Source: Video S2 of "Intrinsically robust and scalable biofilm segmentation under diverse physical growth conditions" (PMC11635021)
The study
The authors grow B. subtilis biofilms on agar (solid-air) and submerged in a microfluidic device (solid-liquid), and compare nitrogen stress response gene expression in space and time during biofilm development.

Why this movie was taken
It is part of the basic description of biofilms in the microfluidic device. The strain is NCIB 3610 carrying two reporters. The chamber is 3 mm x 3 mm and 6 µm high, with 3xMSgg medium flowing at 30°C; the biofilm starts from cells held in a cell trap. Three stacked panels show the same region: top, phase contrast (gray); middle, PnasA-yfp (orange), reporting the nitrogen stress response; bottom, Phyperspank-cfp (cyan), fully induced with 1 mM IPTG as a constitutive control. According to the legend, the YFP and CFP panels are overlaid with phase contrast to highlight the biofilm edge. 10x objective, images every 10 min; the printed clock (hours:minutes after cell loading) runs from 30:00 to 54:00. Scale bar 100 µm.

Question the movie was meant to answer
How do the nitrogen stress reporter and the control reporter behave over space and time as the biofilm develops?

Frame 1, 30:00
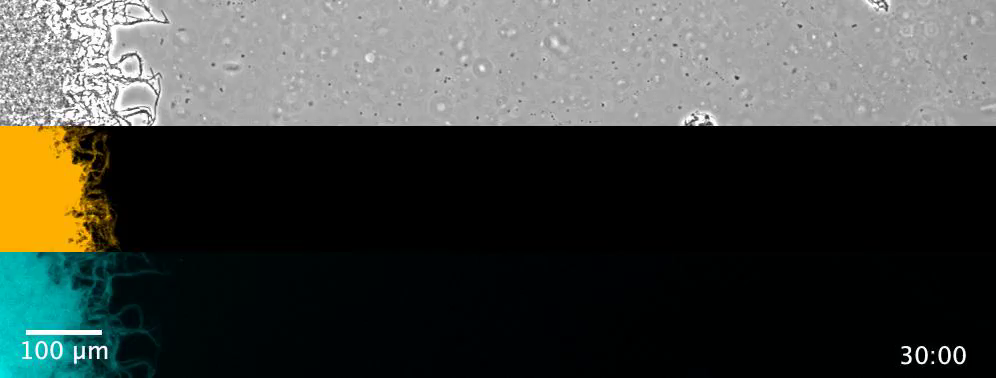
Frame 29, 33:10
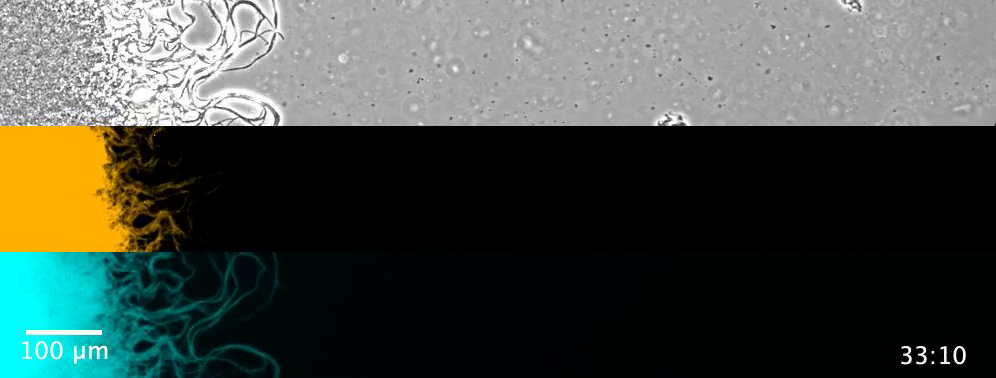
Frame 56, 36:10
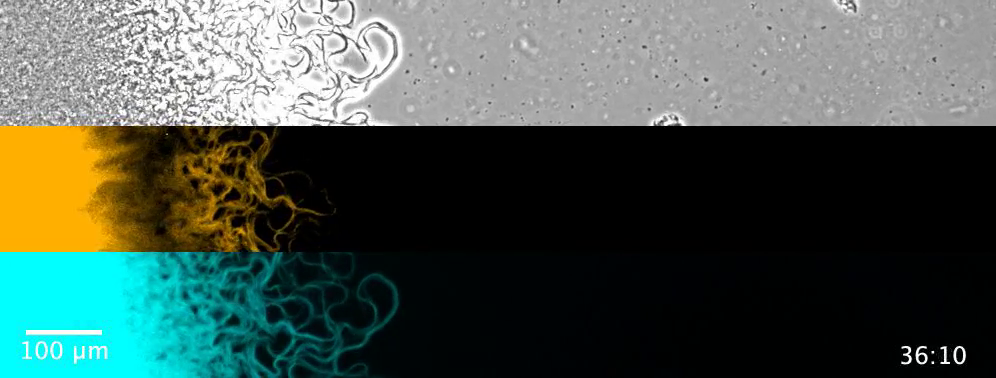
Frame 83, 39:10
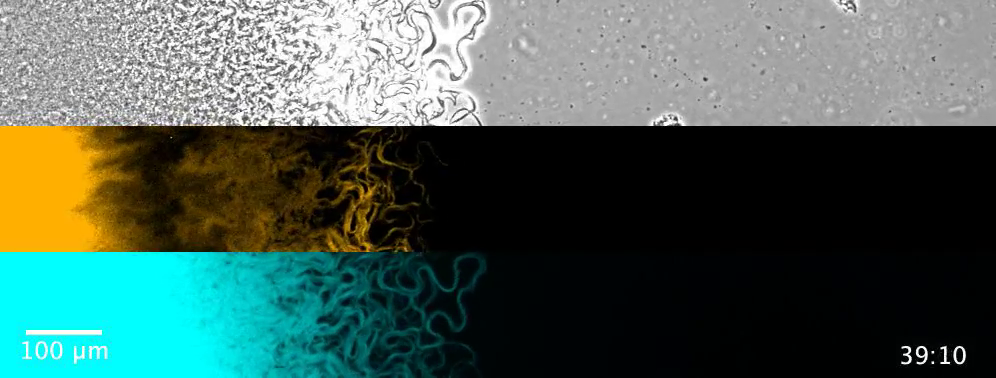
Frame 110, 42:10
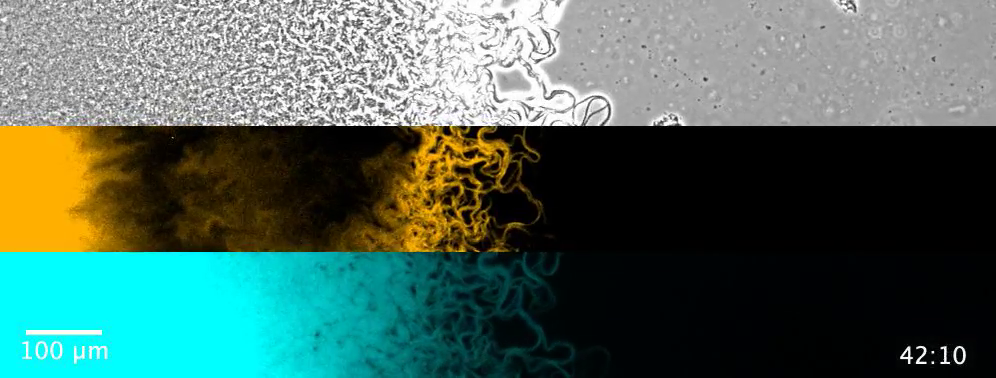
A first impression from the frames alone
Abrupt change near 34 h from a continuous, spreading stress zone to pulsed stress. Frames show: until about 34:00 the saturated PnasA-yfp interior spreads outward behind the front. By 34:50 its border has stopped and become hazy, a dim zone opens, and all later growth is banded. CFP shows no equivalent break. Inference: the system may cross a size, depth or front-speed threshold at which steady stress becomes oscillatory, as critical sizes do in other biofilm oscillations. Alternatively, earlier pulses may be merged and hidden by display saturation.

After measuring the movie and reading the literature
Stress core stops growing, then rings follow
In one bacterial biofilm the bright nitrogen-stress core stops extending at about 34 hours and rings follow, but the reporter at its outer edge fades over some three hours rather than abruptly, and the over-exposed core cannot show whether stress was steady or already pulsing.

What cannot be tested comes first. No unclipped image before 30 h, no series of seeding sizes and no mutant movie exist, so the proposed size or speed threshold, and the claim that stress was continuous, remain untested.

The stop is real in this one biofilm. The core border advances until about 34 h, then recedes. 4 of 4 grey-level contours agree, so clipping alone does not make it. A gap and rings follow, and the control reporter shows no step.

'Abrupt' does not hold. The border slows from the start. At matched control-reporter level, where no stress signal is saturated, the reporter falls about five-fold from 30:30 to 34:30. My first strip measure suggested the edge was off by 33:00; that was exaggerated because the strip followed a few protruding loops, and I have withdrawn it.

Is this decline one beat of the known rhythm? Behind the two denser of five control-reporter contours, stress peaks near 31-32 h, then near 36.5 and 43 h. Rings 1-3 peak at 36.2, 42.2 and 48.5 h and extrapolate to a crest near 30 h, inside the core. Core-rim points fade somewhat like ring points. Against this, three contours show no early peak, several readouts also miss ring 1, the extrapolated crest is 1-2 h too early, and the first valley lies too far out. I give 'outer core is cycle zero' about 50%, as inference.

A genuine later onset of oscillation, about 35%, has real support: the ringless gltA deletion still has a bright centre, so a core can form without the oscillator. Yet agar biofilms show a dark centre, so the core is not general. A size or speed cause is only about 10%: size and time rise together, and the faster front near 33 h rests on few loops.

In 1 of 1 other movie, Video S1, a core also stops and a ring follows. Its core stops by about 31 h. Media replenishment at 33:20-33:30 confounds its first ring, though dimming came earlier.

The source paper states that segmentation begins around 36 h and plots core and rings, without discussing what sets the onset. Size thresholds for a different B. subtilis oscillation are in print. The original agar study could not be opened. What remains is a detail of a reported transition plus an untested cause.

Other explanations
Probabilities overlap where stated.

1. Sustained early expression, rings starting later (true onset of oscillation): about 35%. FOR: the ringless gltA deletion keeps a bright centre out to about 0.4 mm (Fig. 3G-H), so a core does not need the oscillator; the core is broader and brighter than a ring; 3 of 5 contours show only decline from 30 h. AGAINST: the early maximum in 2 of 5 contours, and ring timing compatible with an earlier beat. An inner sustained core with a cycle-zero rim would combine both. Core brightness is not universal: Fig. 1A (agar) has a dark centre, and the Fig. 5B wild-type strip (another reporter) shows no saturated block at its left end, though its zero may not be the trap.

2. Size, depth or front-speed threshold as cause: about 10%, within rival 1. FOR: size thresholds are reported for glutamate/potassium oscillations; visible front speed is about 75 um/h at 33 h against about 45 later. AGAINST: that speed rests on a few loops plus drift; size and time cannot be separated in n=1.

3. Several earlier pulses merged by clipping: about 25%, overlapping the best explanation. FOR: interior at 255; Fig. 2I clips it too. AGAINST: no hidden band seen; the Video S1 trap square declines from 133 to 101 with jitter but says nothing before 30 h.

4. Medium change or imaging artefact: 5-10%. FOR: replenishment in Video S1 at 33:20-33:30. AGAINST: dimming precedes it there; Video S2 has no background or CFP step at 33-34.5 h and no stated skip.

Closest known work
PMC11635021 (source, opened): same experiment, reports segmentation from about 36 h and plots core then rings. Left over: the border stops by about 34 h and the decline before ring 1 is gradual. These are details of the reported transition, not a new phenomenon.

PMC12694845 (nearest outside paper opened, at passages): B. subtilis biofilm model; steady growth while small, periodic above a threshold size set by nutrients, citing Martinez-Corral et al. for onset at 200-350 um radius. Same: steady-to-oscillating with size. Differs: growth/potassium signalling, not PnasA reporter rings. A threshold for the rings would be new, but is untested here.

PMC8754390 (Chou et al. 2022, original agar clock): tried, not in the open collection; may contain onset data, so absence in print is not claimed.

PMC6140484: id from memory, unavailable, nothing rests on it.

PMC9426452 (opened at passages): commentary on colony rhythms; no onset analysis seen.

PMC7062081 (queried for onset/size terms, no match).

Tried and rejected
Abruptness: tested by border position and matched-CFP reporter level; gradual. Clipping as sole cause of the stop: rejected, 4 of 4 contours stop. Frame drift as cause: rejected, the border reverses in displayed and debris-corrected coordinates.

My own earlier claim that the edge was off by 32:30-33:00 is withdrawn: it depended on the farthest-tip front. With a row-median front the 20-70 px strip still falls early (60 to 1 by 32:30), but the 70-140 px strip falls later, 89 at 32:30 and 22 at 33:30, and matched CFP gives 31 to 34.5 h.

The claim that the edge signal was 'highest at 30:00-30:30' is also dropped as evidence of a crest: a maximum at the first frame is not a peak. Front-strip peaks in a check gave no peak near 30 h in the two strips nearest the tip, 31.8 and 32.7 h in the two farther ones, and ring 1 only in the farthest (35.8 h).

CFP break at 34 h: none, but CFP is clipped inside. Hidden bands: trap square shows none at 30-54 h, cannot test earlier. Automatic front speed in Video S1 not used. Ring 4 excluded from the fit (maximum on the last frame).

